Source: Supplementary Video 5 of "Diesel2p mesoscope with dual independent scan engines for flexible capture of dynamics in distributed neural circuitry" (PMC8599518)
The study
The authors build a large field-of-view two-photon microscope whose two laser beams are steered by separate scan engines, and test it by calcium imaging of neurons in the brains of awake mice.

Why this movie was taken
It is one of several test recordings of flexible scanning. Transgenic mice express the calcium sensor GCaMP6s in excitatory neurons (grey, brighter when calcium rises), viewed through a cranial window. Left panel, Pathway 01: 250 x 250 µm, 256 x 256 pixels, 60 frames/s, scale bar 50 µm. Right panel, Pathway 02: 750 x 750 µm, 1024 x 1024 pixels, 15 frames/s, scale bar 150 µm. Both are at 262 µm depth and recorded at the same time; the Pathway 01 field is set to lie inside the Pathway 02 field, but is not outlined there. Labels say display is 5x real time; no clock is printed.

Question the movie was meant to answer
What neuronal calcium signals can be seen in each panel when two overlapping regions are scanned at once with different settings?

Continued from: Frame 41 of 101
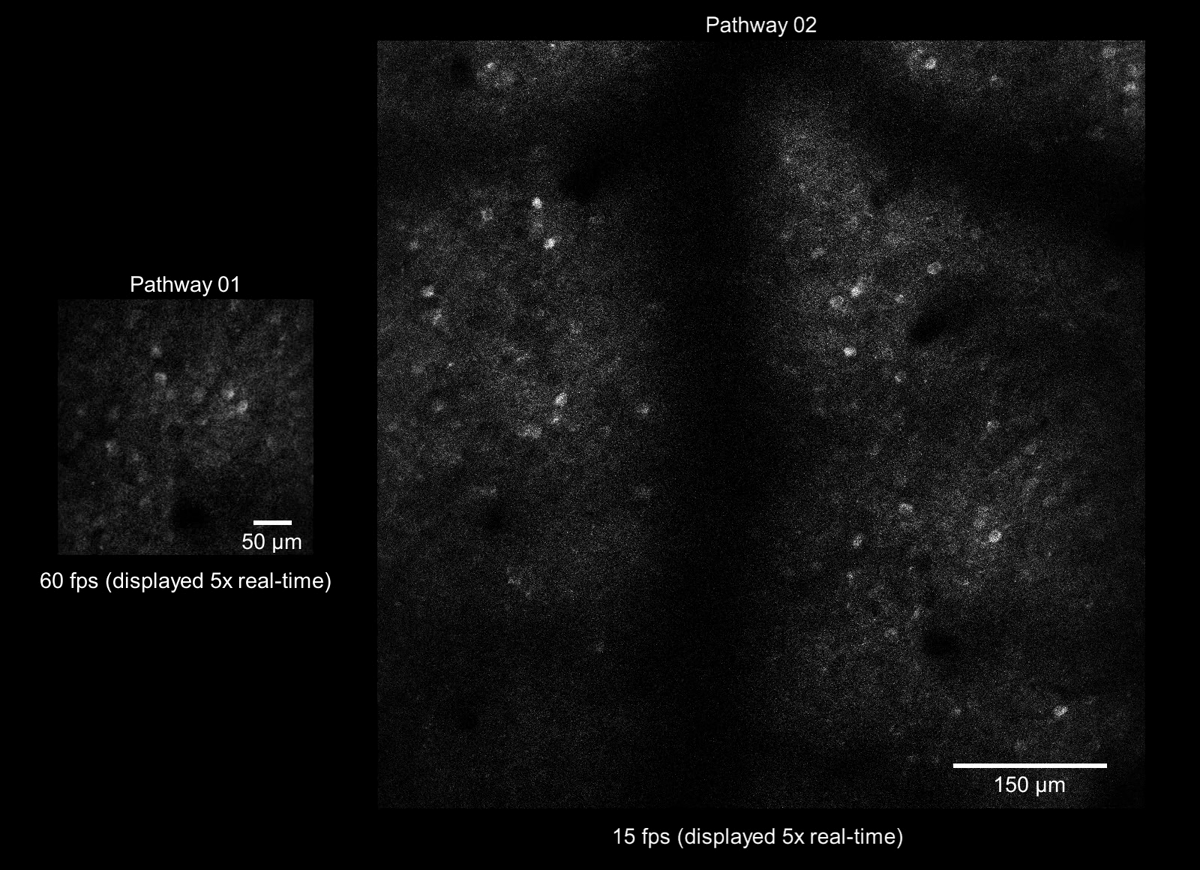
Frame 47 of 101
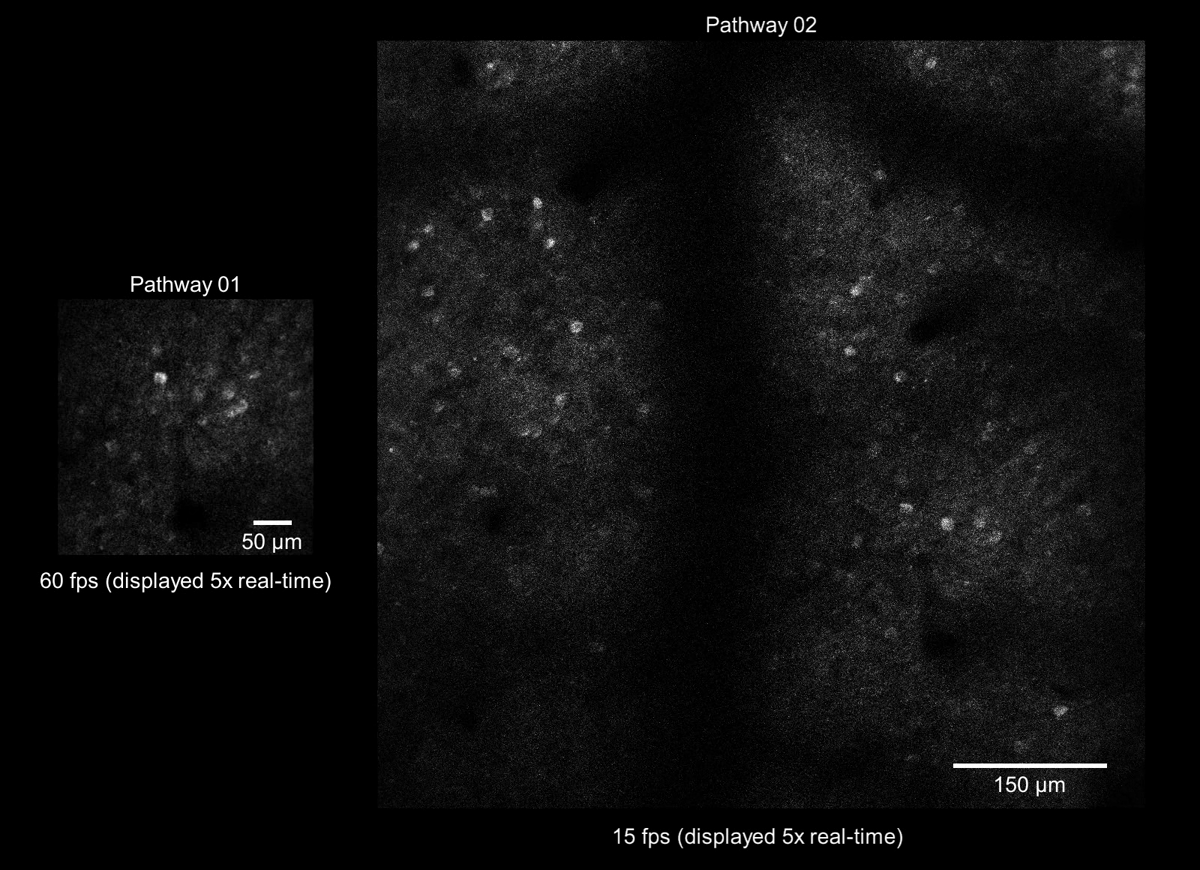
Several neurons on the very bright cell's side now enter calcium transients within a few displayed frames. A ring-shaped soma nearer the vascular shadow rises quickly and stays lit, so its neuron may be firing repeatedly. A small group near the very bright cell strengthens over the same stretch. Shared input could group them, but their steps differ and other cells there stay dim. Across the shadow, the ring-shaped soma near the slanted vessel fades as its calcium is cleared, while a soma below that vessel rises.

In the patch, a structure next to the soma that had just been active brightens into an elongated cluster, probably adjoining cell bodies or a soma with part of a dendrite. Then one soma on the opposite side of the patch flares abruptly in the last frame, probably a new spike burst. Its counterpart in the large field remains moderate, so the display-offset idea predicts that it will brighten there soon. Another large-field soma rises late, after a weaker rise at its matching place in the patch, which tentatively fits that offset.

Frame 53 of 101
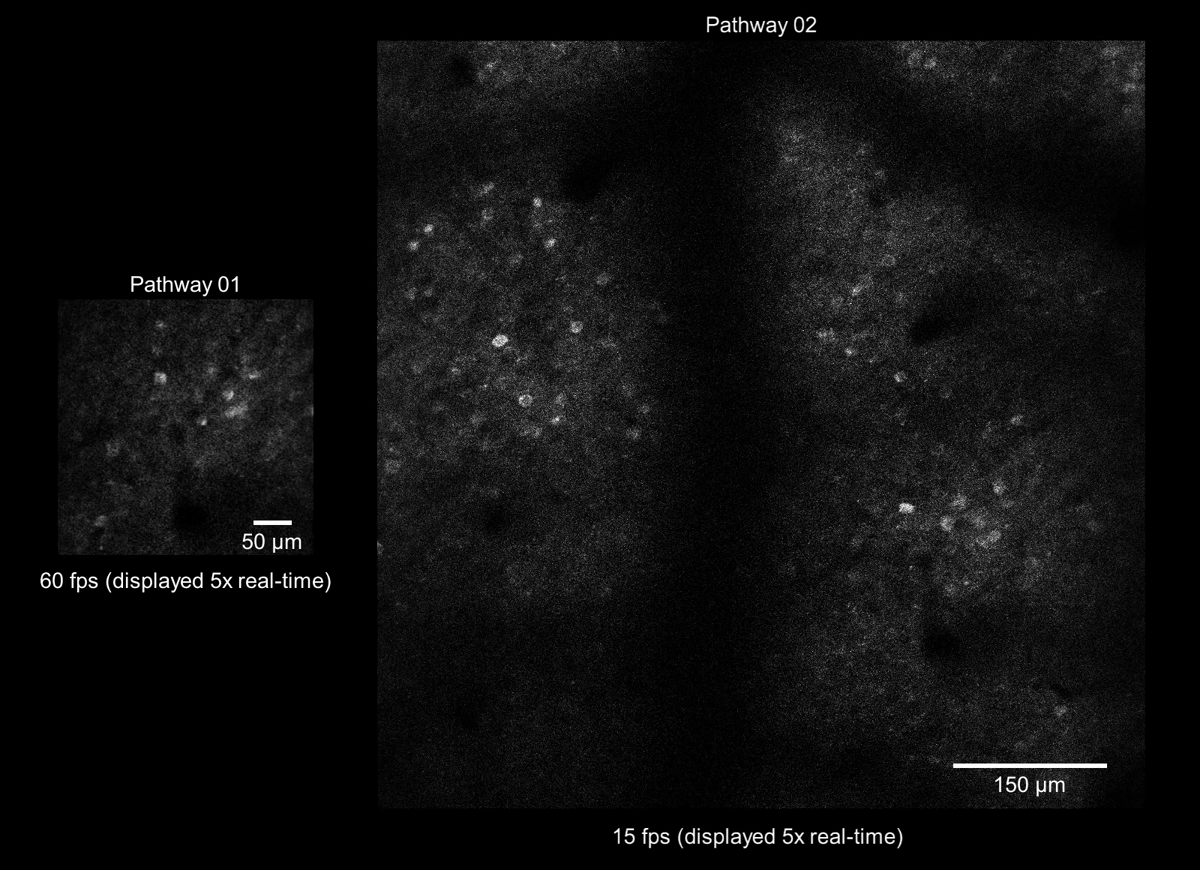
The ensemble keeps turning over, and the patch's flared soma now provides the expected match. It stays bright for a few displayed frames and then dims as its calcium is cleared, while its counterpart in the large field brightens about three to four frames after the flare and is still strong. This supports a display offset of several frames. A second soma, across the patch, also rises and fades there before it is clearly bright in the large field.

Beside the patch's elongated cluster, one compact soma and then a smaller one below it stand out as the cluster fades. They are probably separate cells with their own spike bursts.

On the very bright cell's side, two large-field somata about 60 µm apart go from faint to bright almost together at the end. Shared input could align them, but chance could too, and dim cells between them argue against a spreading wave. The very bright, evenly filled soma has itself dimmed slowly and is now about a third weaker than near frame 20. Constant overexpression would not do this, so part of its light probably reports calcium that is being cleared.

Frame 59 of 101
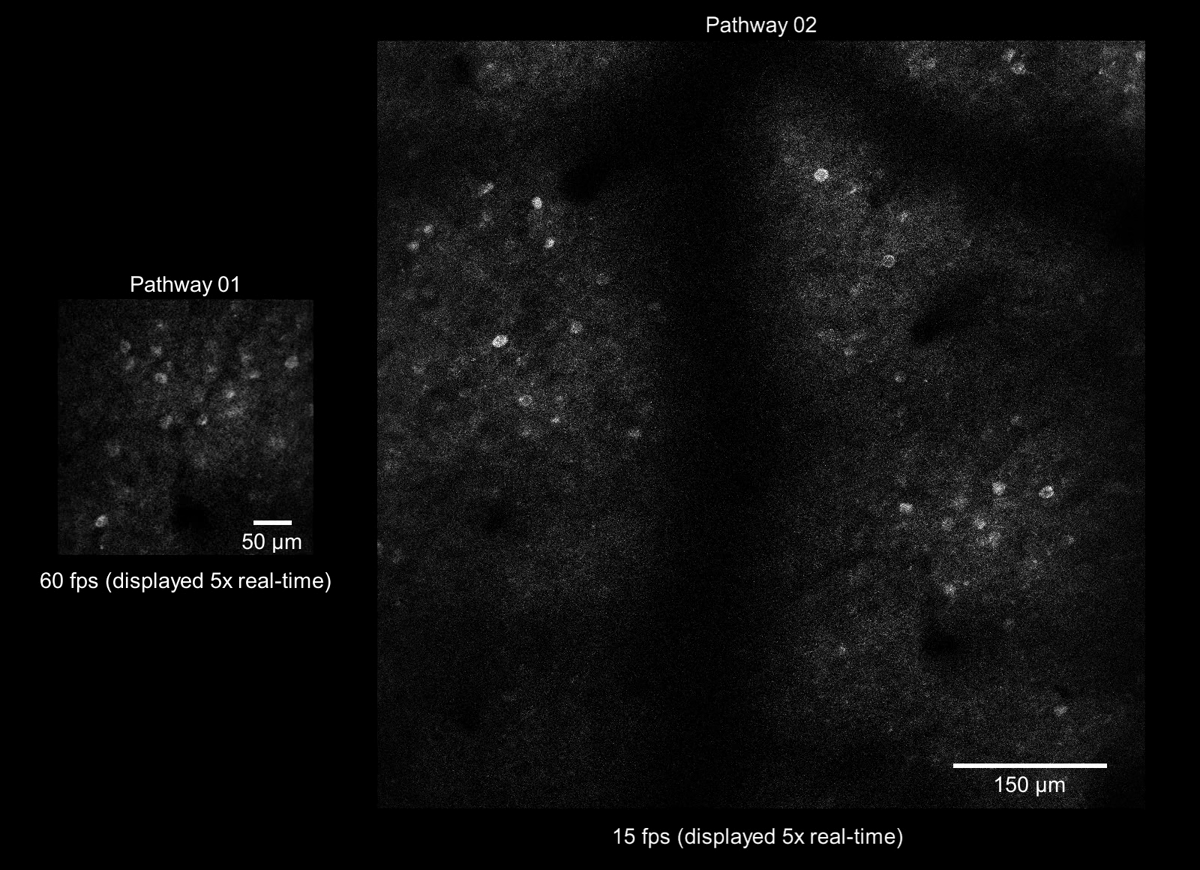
The patch shifts from a few strong calcium transients towards activity in more cells. One neuron at its edge rises abruptly early on and stays lit, and a second, near the lower corner, doubles its signal and becomes one of the brightest cells, so both probably keep firing. The earlier flared soma and the elongated cluster fade as calcium is cleared. Several other somata then emerge faintly from the neuropil, perhaps with only a few spikes each, and shared input could explain the overlap.

The edge neuron's counterpart in the large field becomes bright only at the end, about four displayed frames later, and the flared soma's counterpart dims late too. Both fit the display offset, which predicts that the patch's weak risers will appear there next.

Across the vascular shadow from the very bright cell, a ring-shaped soma strengthens gradually, then another farther along goes from faint to very bright within about two frames, probably a strong spike burst. Two neighbouring somata beyond the shadow's branch also light up. The very bright cell stops dimming and jumps up in the last frame while nearly all its neighbours stay level, which looks like a calcium transient of its own rather than a change of focus.

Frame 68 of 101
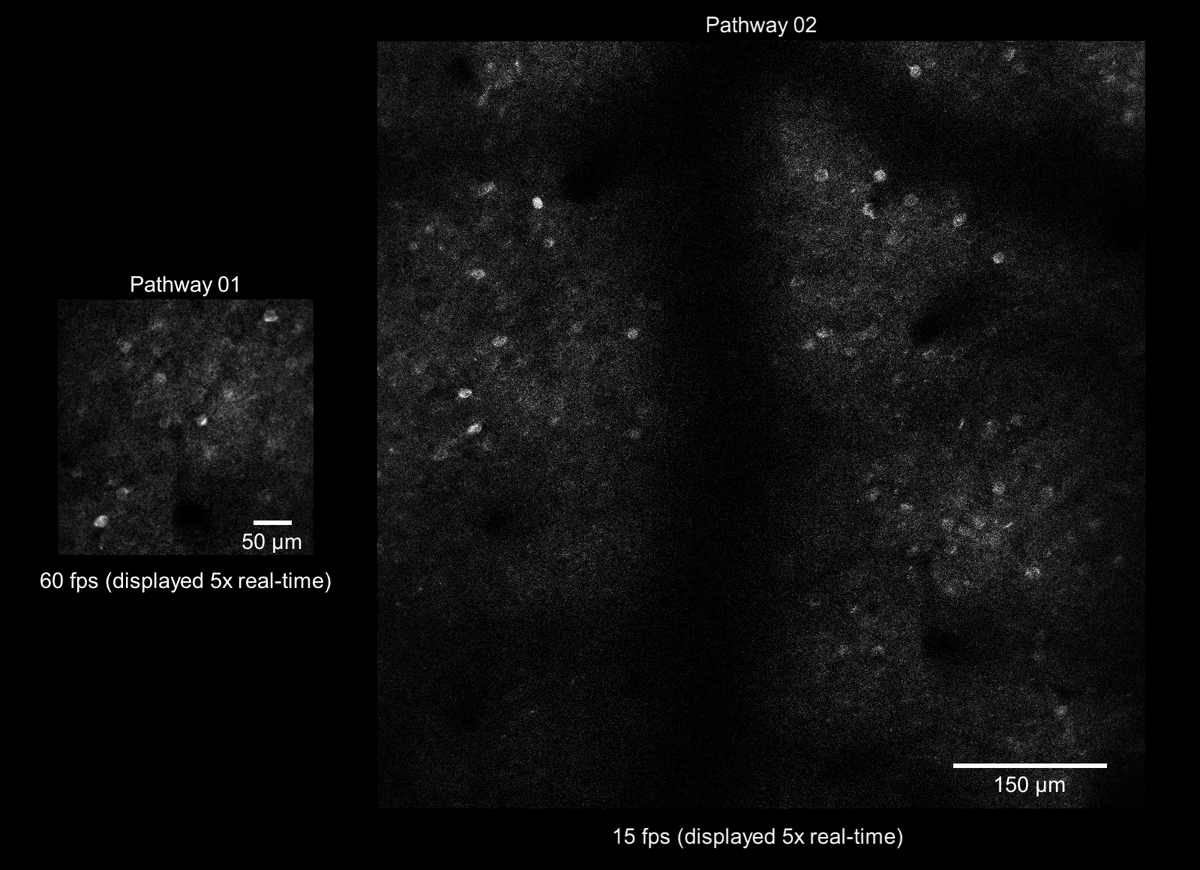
Two local groups of neurons begin calcium transients in the large territory, while the patch narrows to a few strongly active cells. On the patch's side, one soma near the shadow's branch rises first, then two neighbours around a small vessel and another soma join within about three displayed frames. Across the shadow, two somata roughly 35 µm apart become bright almost together late on, one already faintly lit. Shared input is plausible for both groups, but dim cells among them argue against a wave. Nearby, a large bright soma fades markedly, so much of its signal was calcium-dependent. The very bright cell completes its abrupt rise by about frame 61 and then stays high, as a burst of spikes would produce.

In the patch, a compact soma brightens quickly and stays lit, probably through repeated firing. Another appears later near the edge, and the lower-corner soma strengthens again; most weak risers fade. One of these brightens afterwards at its matching large-field position, fitting the display offset. The compact soma's match also rises there four to five frames later, but only to about half the brightness. Its timing therefore fits the offset, and a difference in focal depth or sensitivity probably explains its weakness.

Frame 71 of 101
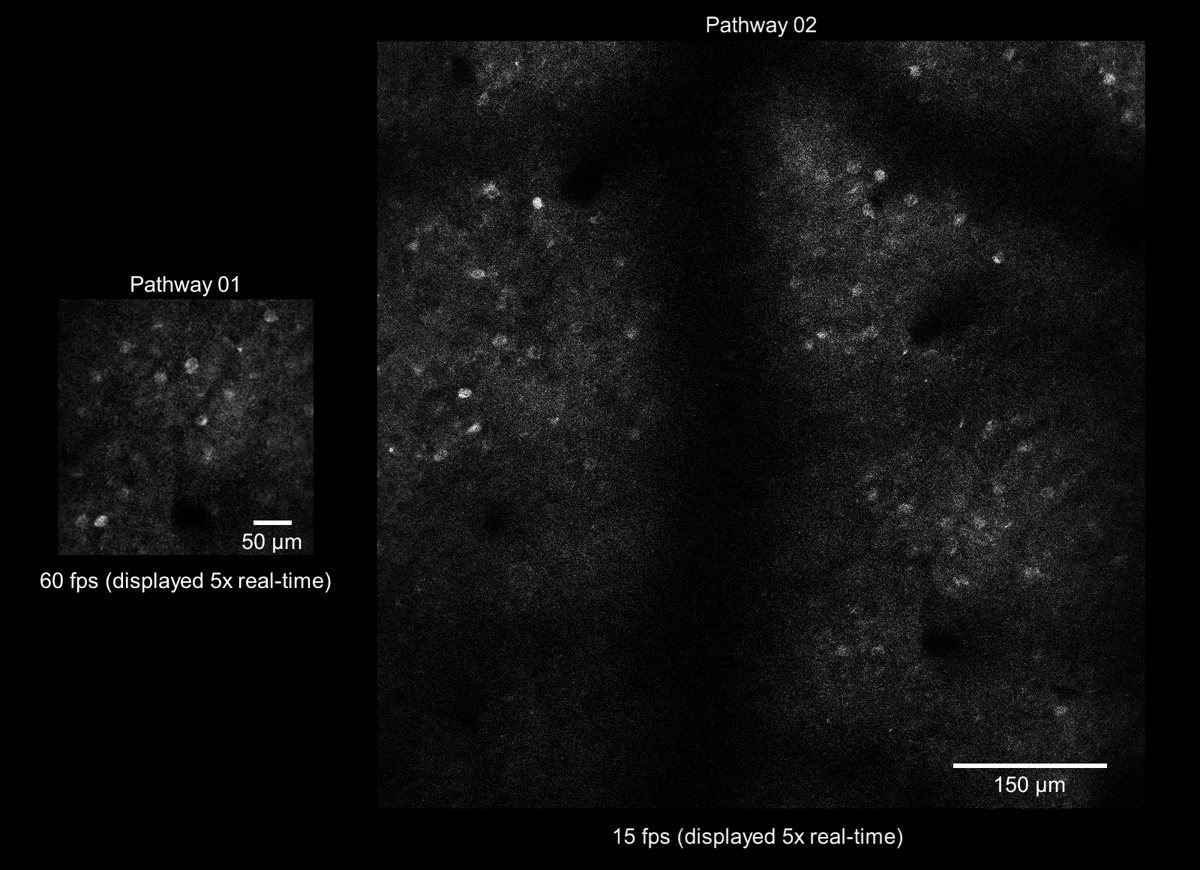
The population keeps changing members while some transients persist, so the two panels hold a mix of new firing and decaying calcium. In the patch, a ring-shaped neuron rises in steps and stands out clearly by the last frame, probably through a spike burst, although the lower-corner soma remains the brightest cell. Near the ring a tiny bright spot appears, perhaps a dendrite or axon varicosity in cross-section. The compact soma and the one at the patch's edge weaken as calcium is cleared.

That edge soma's counterpart now brightens in the large field while the original fades, again fitting the display offset. The new ring-shaped cell has no bright counterpart yet, so it offers a further test; the compact soma's match stays weak.

Elsewhere in the large field, a neuron beyond the branch of the vascular shadow rises and stays lit. Around the small vessel, one soma fades while others strengthen, so that group did not decay as a unit. Shared input may have helped start them, but their activity then diverged.

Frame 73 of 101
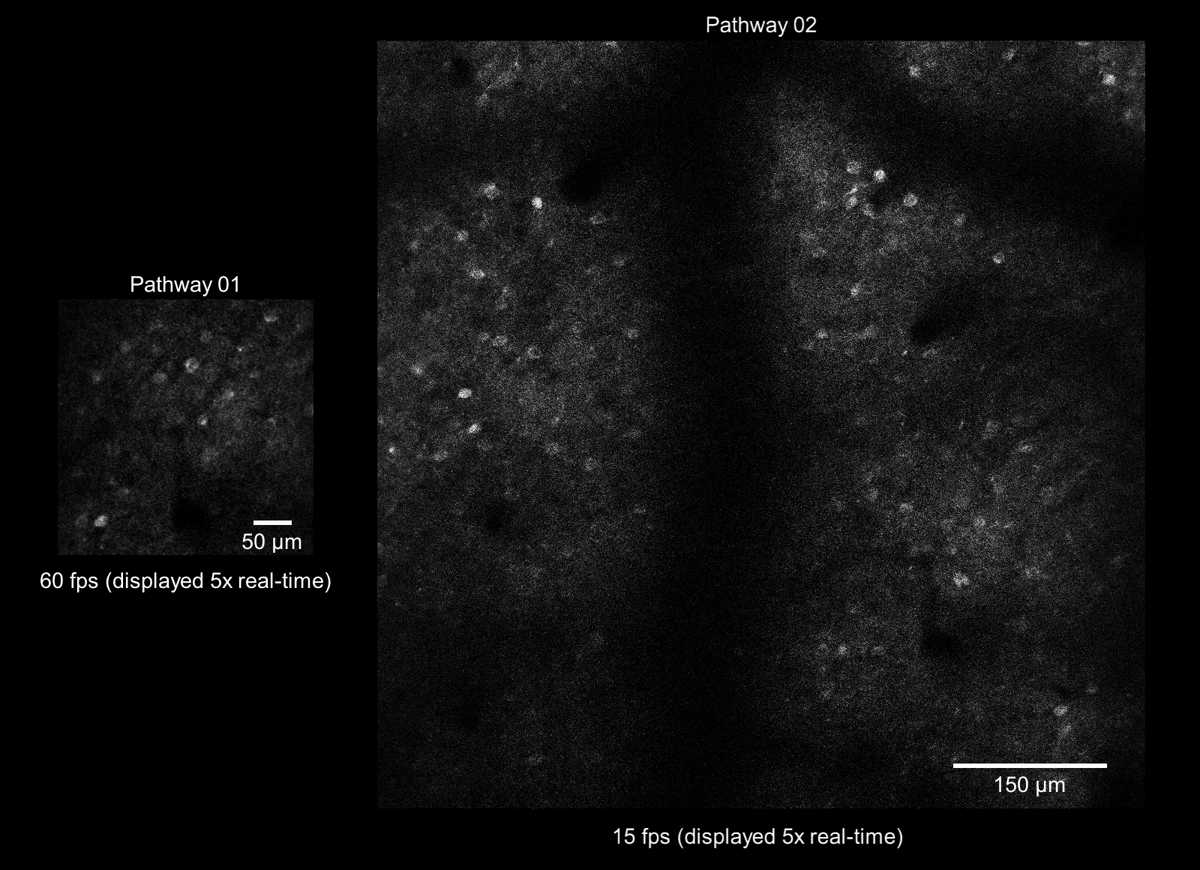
The large territory goes through a brief upswing. Its overall glow, much of it neuropil, rises by about a fifth from frame 70, and around 20 neurons start calcium transients within about three displayed frames, more than independent timing would give. Shared input or a change in brain state could do this. Around the small vessel near the shadow's branch, one soma strengthens, a neighbour with a bright process emerges, and a soma across the vessel then brightens, while another beside it fades, so the cells still do not act as a unit. Across the shadow, two somata well over 100 µm apart go from faint to bright together, and dimmer cells between them argue against a wave.

The patch is already past its own peak of glow, at about frame 69, and quietens. Its compact soma and edge cells dim and the ring-shaped neuron declines slightly, as expected once spiking slows and calcium is cleared. The soma above the patch's vessel and the fainter one of the edge pair also fade, while their matching large-field somata rise, which again fits a display offset. The ring-shaped cell still lacks a bright counterpart, and the compact cell's remains weak.

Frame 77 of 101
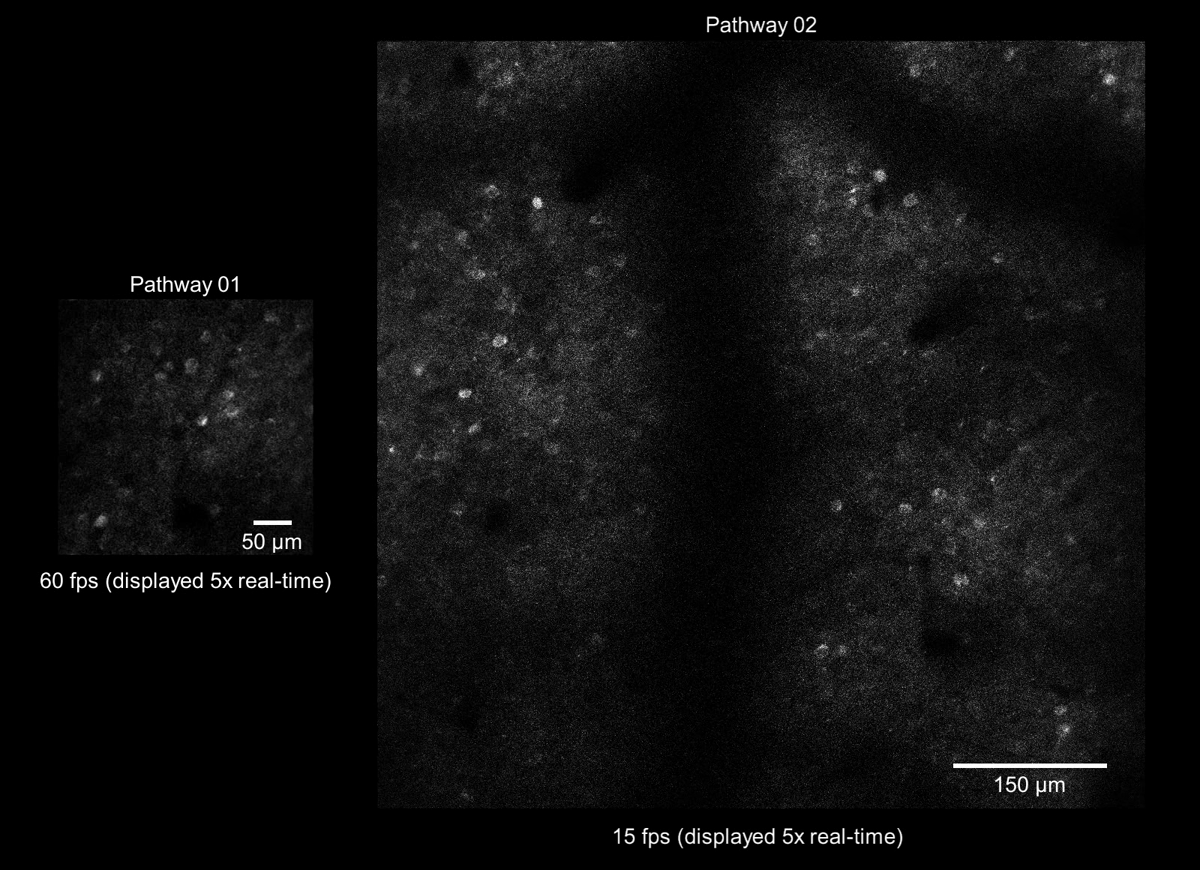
The ring-shaped neuron's calcium transient, now ending in the patch, appears at the matching place in the large field. There the cell emerges from the neuropil over the last two or three frames, about five displayed frames after its onset in the patch, so the test set earlier supports a display offset. A small bright spot beside it also appears at the matching position. Another soma nearer the vascular shadow brightens in both panels during the interval, but its patch signal had already begun to rise at frames 69–71, so its large-field rise can be the same event seen late.

In the patch, the compact soma jumps again to become the brightest cell, probably with a new spike burst on a decaying transient. The central soma strengthens, and a cell a short distance away brightens beside its already lit neighbour. Shared input is possible, but most surrounding cells stay dim.

On the very bright cell's side, one soma of a close pair becomes strongly lit while its partner fades, which suggests separate spike bursts. Across the shadow, a soma at its edge rises midway and then weakens slightly. Around the small vessel, several cells dim as calcium is cleared, while one stays bright, so this group again fails to decay as a unit.

